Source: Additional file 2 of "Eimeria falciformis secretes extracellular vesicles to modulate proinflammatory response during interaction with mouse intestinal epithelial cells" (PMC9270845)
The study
The authors put freshly excysted sporozoites (the invasive stage) of the parasite E. falciformis on mouse intestinal epithelial cells that had been inactivated with 4% paraformaldehyde for 20 min and washed, then collect the culture medium to study what it contains and how live epithelial cells respond to it.

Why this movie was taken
It records the culture with parasites before the incubation (18 h at 37 °C, 5% CO2). About 2 million sporozoites were added to about 1 million plated cells. Companion movies show the control without parasites before and after incubation, and the parasite culture after incubation. Single greyscale panel, apparently transmitted light; no fluorescent marker is mentioned. The red clock runs from 00:01:20 to 00:01:46, read here as h:min:s (about 26 s); its zero point is not explained. No scale bar is visible in the two frames checked and no magnification is given. Nothing in the field is labelled.

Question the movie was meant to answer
What do the parasites and the inactivated cell layer look like, and what if anything do they do, before incubation?

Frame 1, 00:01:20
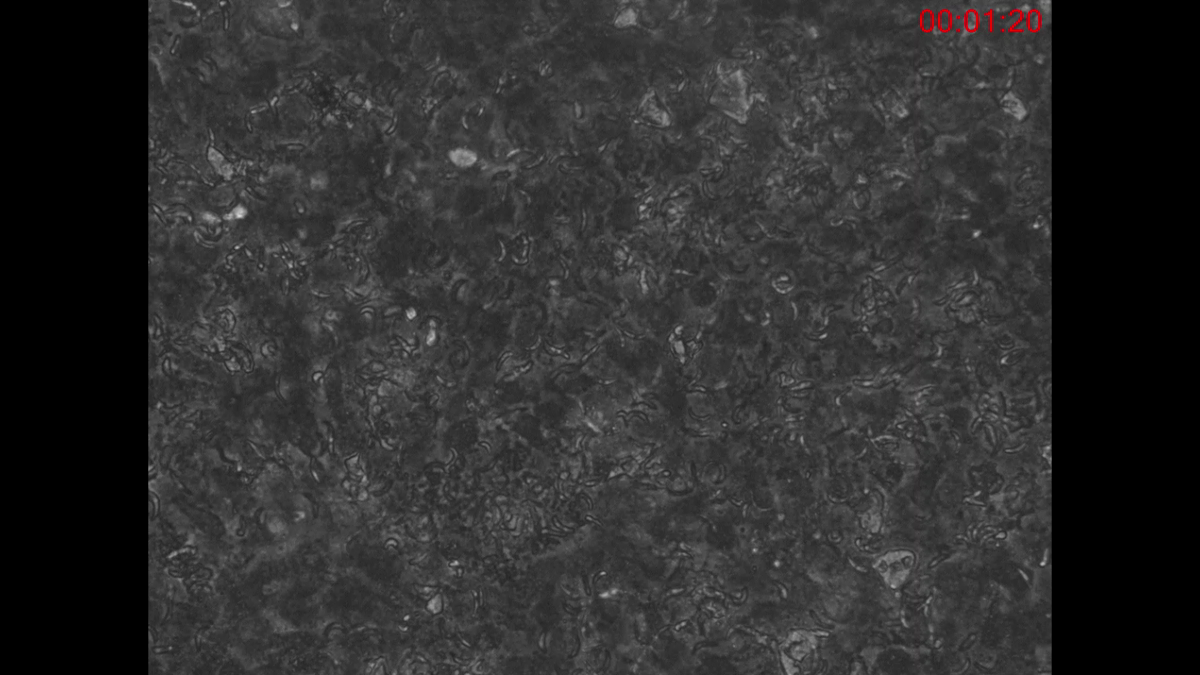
The system pairs a live parasite with a host layer that can no longer answer it. Eimeria falciformis sporozoites are motile, polarised cells. In related apicomplexans, micronemes at the apical end release adhesins, which an actin–myosin motor under the membrane drives rearward so the cell glides; rhoptry secretion then helps it enter a host cell. Here paraformaldehyde has crosslinked the epithelial cells, so they should keep surface for the parasites to touch but cannot signal, remodel their cytoskeleton or secrete actively. Material that accumulates in the medium over 18 h should therefore come mainly from the parasites, though fixed cells may still leak, which the parasite-free control addresses.

At this point the sporozoites lie densely over the layer as slender crescents, some singly and some in tangled groups, as expected at about two per plated cell. Many keep the smooth curve of an intact sporozoite, a shape held by the pellicle and its microtubules; a few look tightly curled or nearly ring-shaped. The epithelium forms a mottled, nearly continuous sheet with indistinct borders, and the pale angular patches are probably gaps in it. One frame cannot show whether the parasites are gliding, or whether any sit inside cells rather than on top; the following frames can test the first.

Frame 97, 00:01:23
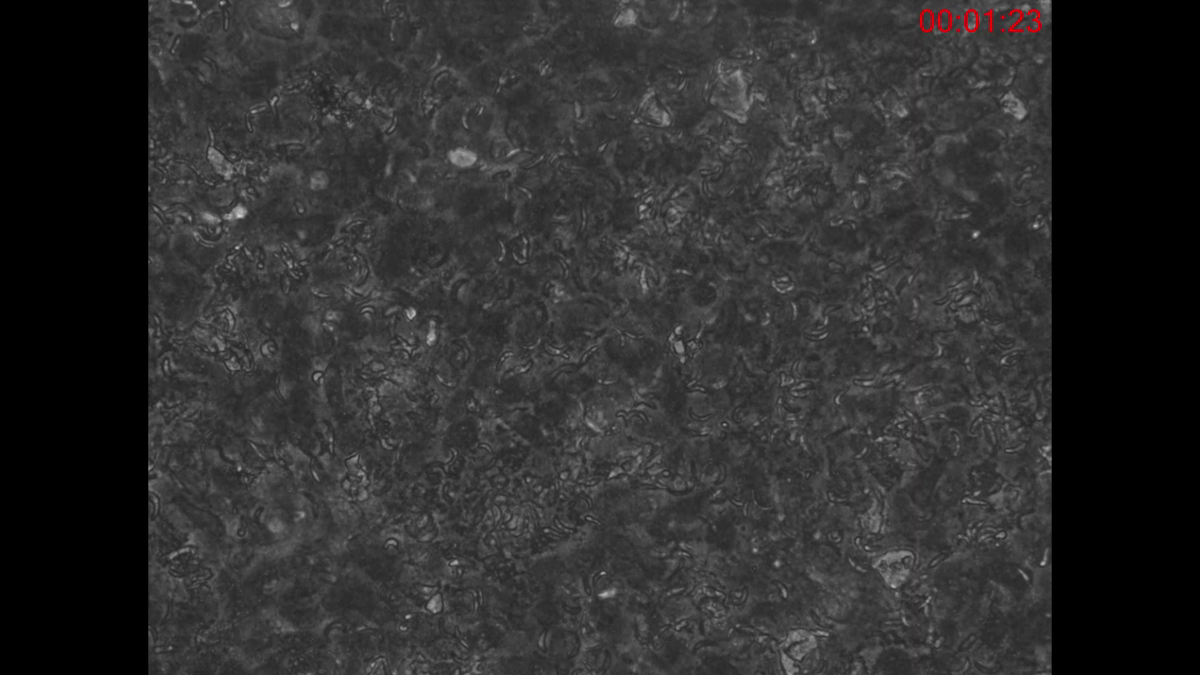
At least some sporozoites appear alive and motile: while the epithelium and most parasites hold position, a minority change pose within 3 s. In the tangle toward the right edge of the layer, one crescent beside a dark rounded epithelial cell starts to swing at about 00:01:22, and by 00:01:23 its free part lies outside the tangle while a bright point at its base stays put. The dark cell does not move, and the gaps keep their edges and contents, so stage drift, bulk flow or a field-wide focus change would not explain such selective movement.

The likely engine is the parasite's own actin–myosin motor with flexing of the cell body, since the fixed host cells should be unable to push. Swinging about one end resembles the waving of Plasmodium sporozoites, which attach at one end and move the body around (PMC8557484). It is not gliding, and I cannot follow any parasite along a sustained path. The still ones may be resting, attached, exhausted or dead; stillness alone cannot separate these. No host-cell entry can be identified.

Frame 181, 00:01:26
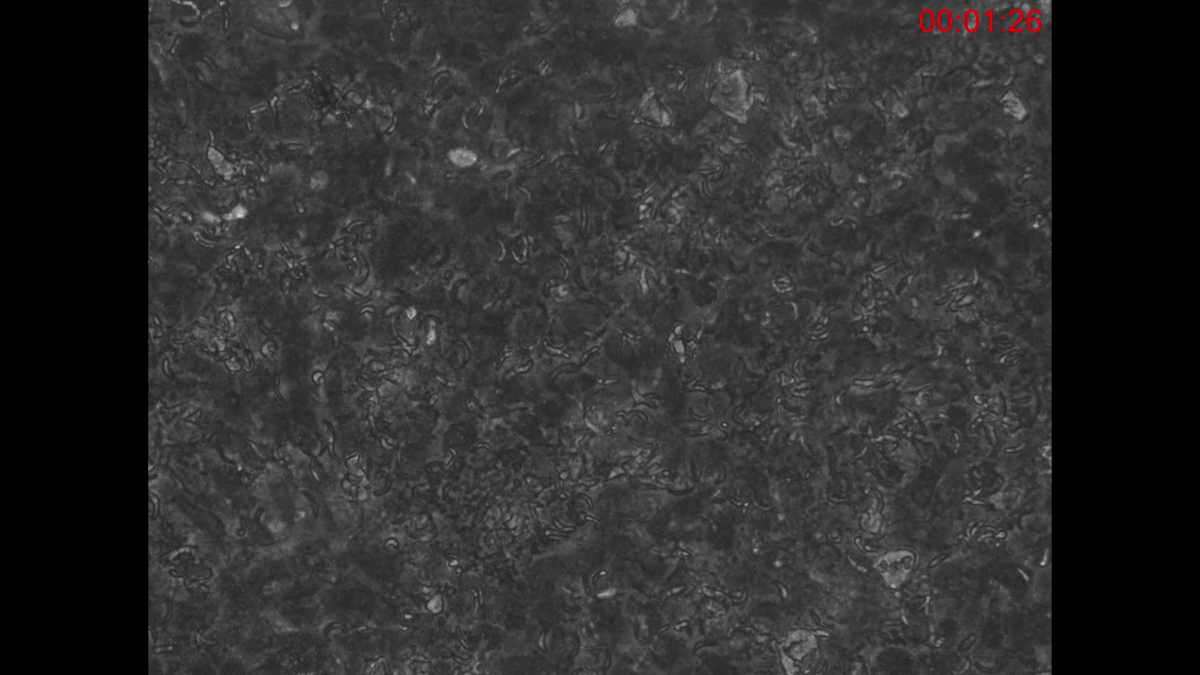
The swinging sporozoite completes its movement: until about 00:01:24 its free part pivots on a nearly fixed point at the edge of the right-hand tangle, then bends back within a second into a bright hook beside the dark rounded epithelial cell and holds that pose to 00:01:26. Its closest neighbours shift little and the dark cell stays put. By estimate, rotational diffusion should turn a free cell of about 10 µm only several degrees in a second, so active bending or pivoting is the better explanation.

Such movement probably needs attachment at one end with the motor pulling on it. In Plasmodium sporozoites, waving shows that a cell can attach to a surface but is separate from productive gliding, which needs repeated cycles of adhesion and release (PMC8557484). Most other parasites keep their places and curvature here, so few seem to be gliding. Firm attachment, crowding, cooling during imaging or loss of viability could each explain that. The epithelial gaps do not change, and I see no invasion.

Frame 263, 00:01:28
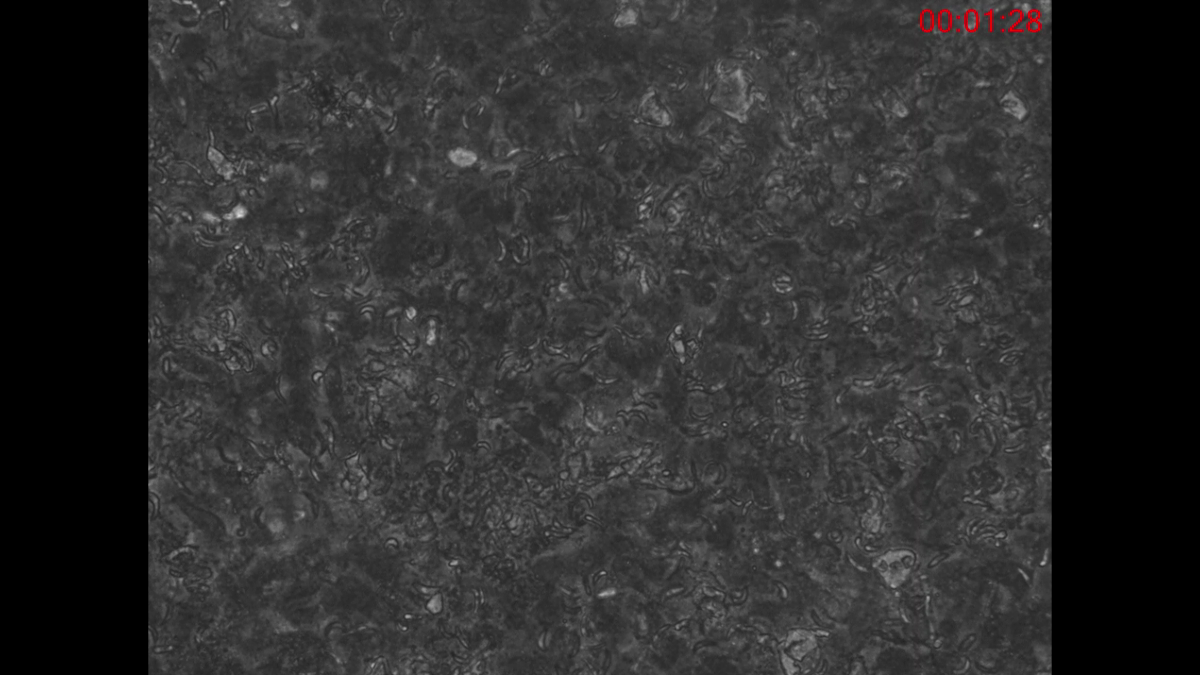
A minority of sporozoites keep adjusting their pose over these 2 s. In the right-hand part of the layer, a small group of roughly parallel crescents progressively tilts and closes into a tighter bundle, while the ring-like parasite and stacked crescents nearby barely move. Because this change builds gradually and is confined to the group, it fits parasite-driven movement better than flow or stage drift. It modestly strengthens the case for live parasites, although a small focus shift could still alter how overlapping cells look.

The group may be flexing or sliding briefly, with attached neighbours tugged passively, so I cannot say that every cell in it is motile. If the actin–myosin motor is working, adhesion that does not release, or contact with neighbours, could turn its force into bending and pivoting rather than travel. That is a guess. The fixed epithelium and its gaps stay unchanged, and I see no sustained glide or host-cell entry.

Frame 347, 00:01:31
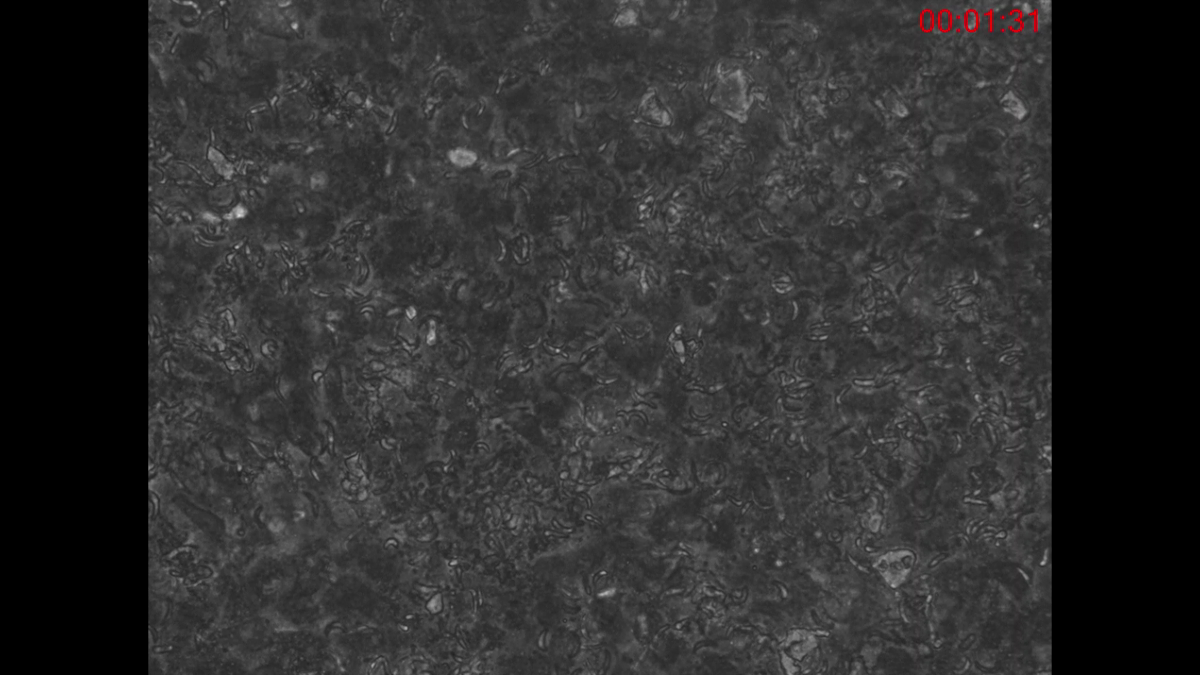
The sporozoites still show only local activity: most keep their place and curvature over these 3 s, while a few change angle. In the small stack in the right-hand part of the layer, the upper crescent settles nearly level and a clearer space opens between it and the crescent below. The new arrangement persists once reached, so it is more than flicker.

A second kind of movement appears over a dark cell at the left margin, where a pale, blurred body keeps advancing in one direction. It covers roughly a tenth to a fifth of a parasite length in this interval, while nearby crescents hold still. It is probably a parasite above or below the plane of focus moving slowly, though its outline is too soft to identify.

Brief pivoting by parasites held at part of their surface would fit the stack. If the motor is running, patchy attachment could let one end swing while the other stays anchored, but I cannot see attachment sites, and a neighbour's push could do the same. The fixed epithelium does not reshape around the parasites, and I can identify no entry.

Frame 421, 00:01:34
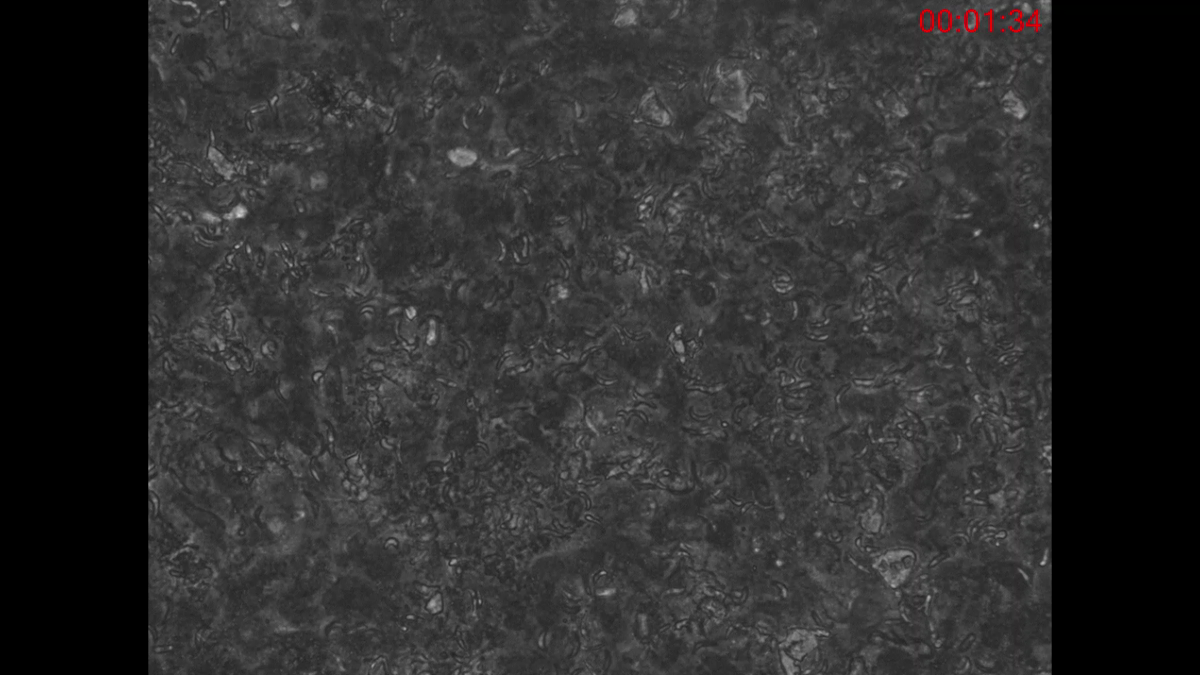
The sporozoites in the middle of the layer stay essentially where they were over these 3 s, with no sustained glide or entry that I can follow. The upright pair, the closely apposed crescents and the cluster around the small bright gap all keep their places and curvature. Most of the apparent difference arrives abruptly at the end and affects parasites and fixed epithelium alike, so it reflects image sharpness rather than a burst of motility. The altered poses reached earlier in the right-hand part of the layer remain, so those were real changes of position.

One exception is the small bright body left of the central clusters, which begins to broaden in the last second. If it is a sporozoite seen end-on, it may be starting to tilt.

The parasites' steadiness says little about attachment: a cell of about 10 µm that has simply settled in still medium would diffuse only slightly in 3 s. Surface adhesins could hold some, and residual aldehyde might bind others, but both are guesses. Neither shows whether the still parasites are alive.

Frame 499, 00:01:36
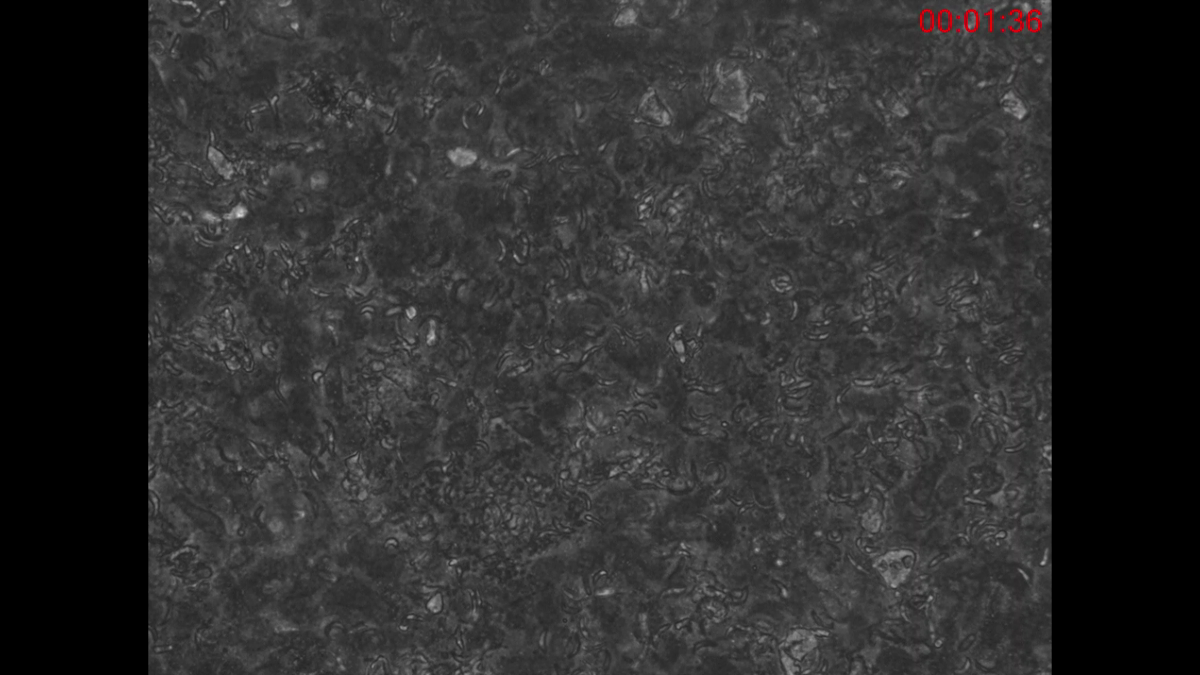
A probable sporozoite tips over, while most others stay put. Just left of the central parasite clusters, a small bright body stays compact until about 00:01:35, then within roughly a second stretches into a beaded streak about one parasite long. A bright point at one end of the streak barely moves, and the streak stays in its new pose to 00:01:36, dimmer but still visible. The stacked crescents, the nearby parasites and the small bright gap keep their places throughout, so focus drift does not explain it.

A sporozoite standing on end would do this: its long, dense cell looks compact and refractile end-on, then elongated as it lies down on the layer around its anchored end. In related parasites, an attached cell can stand upright on its posterior end and rotate using the same motor as gliding (PMC11631758). Passive toppling after one attachment gives way, or debris shifting, could look alike. This supports motility or loss of attachment in one cell and shows neither gliding nor entry.

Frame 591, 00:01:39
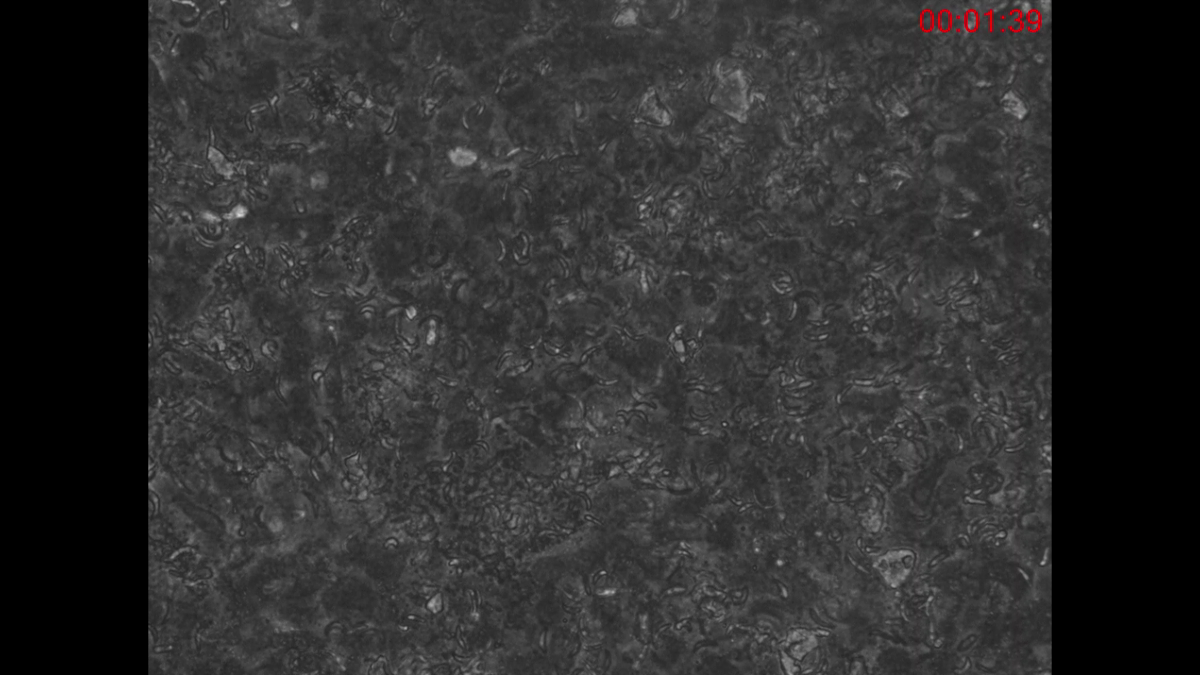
The sporozoites made only small, slow movements over these 3 s. The ring-like parasite stays tightly curled but turns slightly in place. The stacked crescents and the long crescent over the darker cell below them keep their places and order. In the fan-like group toward the right edge, overlaps look slightly different, but I cannot follow any one cell through a turn. The streak left by the tipped body keeps its new pose. The fixed epithelium is unchanged.

The mostly steady curvature fits cells holding their shape passively through pellicle and microtubules, with little flexing; dead but intact parasites could look the same. A slight turn of one curled cell is within what diffusion or a neighbour's touch might produce, so it adds little evidence of motor activity. Productive gliding is evidently rare among the parasites I can follow, but whether the still ones are bound, resting or dead remains open. I see no entry.

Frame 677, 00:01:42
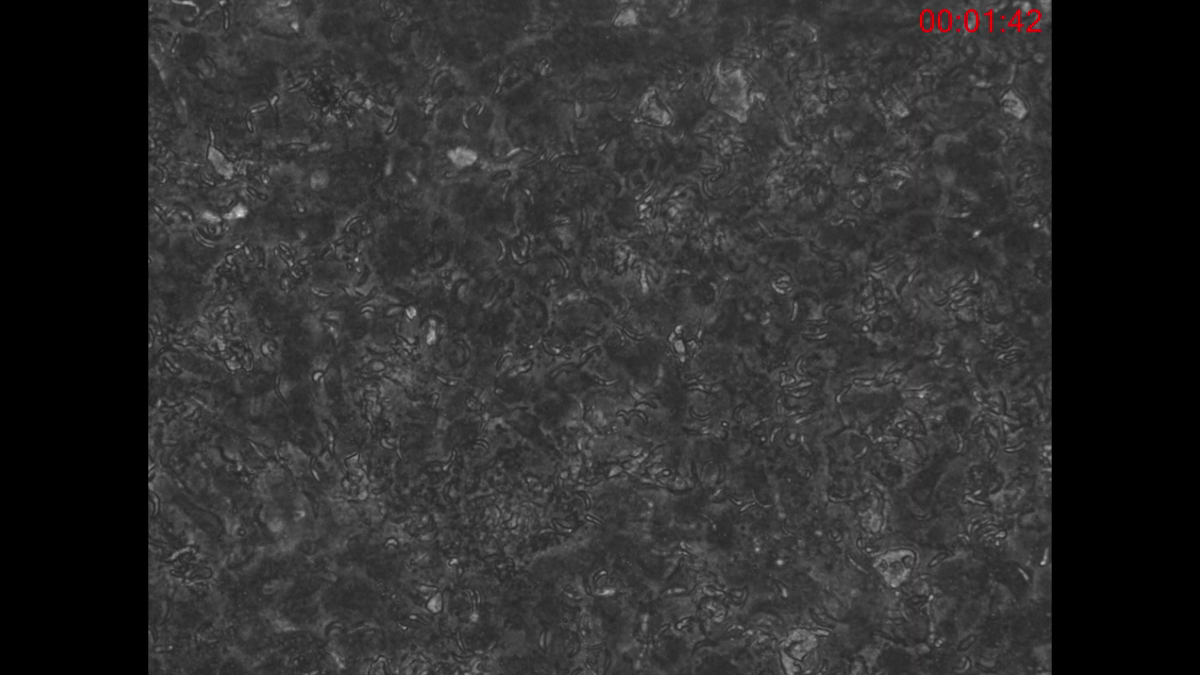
Most sporozoites again hold position, but two or three change angle. In the small stack near the right edge, the upper crescent settles from a slight tilt to level by about 00:01:41. In the larger group of stacked crescents, the lowest one turns by roughly 15 to 20 degrees and lies obliquely below the others. Near the upper border of the layer, a crescent sweeps its bright part back along a curve, as if rocking in place. The long crescents bordering the darker epithelial cell and the gaps in the sheet stay put, so drift does not explain these turns, though tilting through the plane of focus may contribute. I see no entry.

Back-and-forth rocking is a known non-productive mode in related parasites, where a cell works against a single adhesion patch (PMC11631758, PMC8557484); I cannot show that it is the cause here. For the medium collected later, movement and secretion are linked but not identical: in E. tenella, an inhibitor that reduced sporozoite motility also reduced micronemal secretion (PMC4331428). Still cells may nevertheless secrete, and dying ones would leak cytoplasmic proteins.

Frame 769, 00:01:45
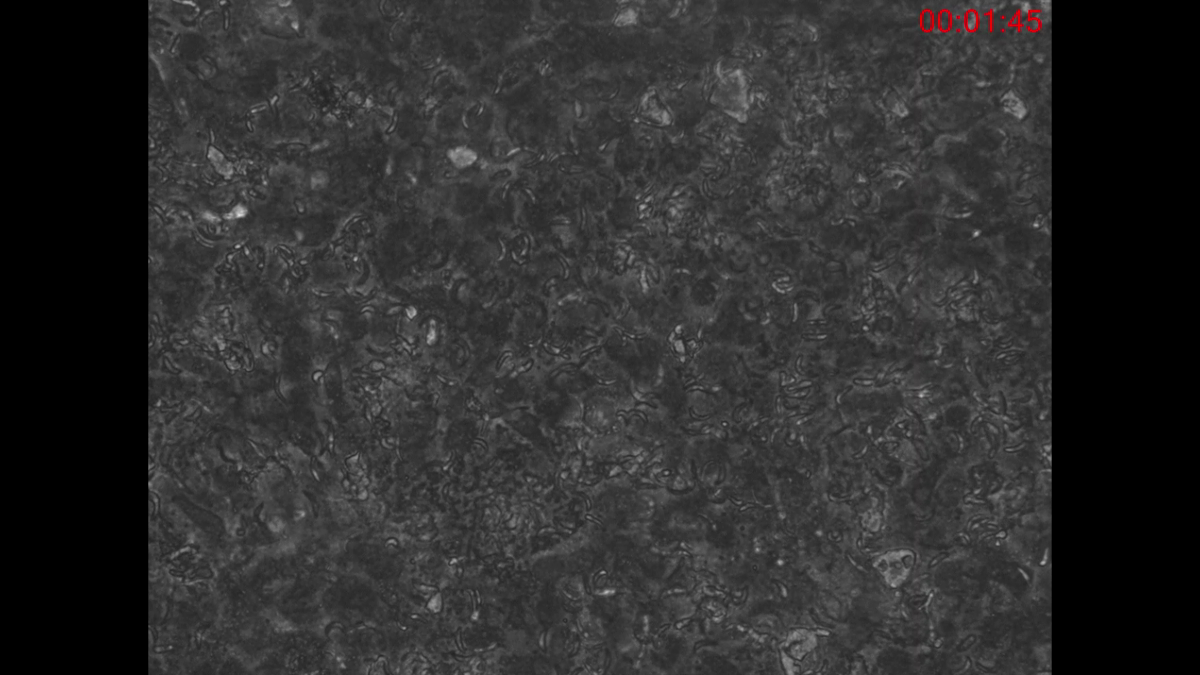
A few sporozoites go on shifting while most stay in place. Beside the dark rounded epithelial cell at the right edge, a bright spot at the tip of a crescent strengthens and moves slightly away from that cell, as if the tip were tilting. In the fan-like group, the arcs keep their order but their outlines shift a little. The chain along the upper border of the darker epithelial cell and the gap edges hold, so these are local changes.

Across the clip, then, the pre-incubation culture is a dense population of mostly intact-looking sporozoites, largely stationary on a layer that does not move, with a minority that swing, tip over, turn or creep. None makes a clear productive glide. Invasive sporozoites need not glide continuously; in related parasites, motility depends on calcium-triggered adhesin release and on warmth, so cooling on the stage could probably keep living cells quiet. About 26 s cannot separate quiescence from death in the still ones, or rule out slow entry or secretion, which leaves no visible trace here.

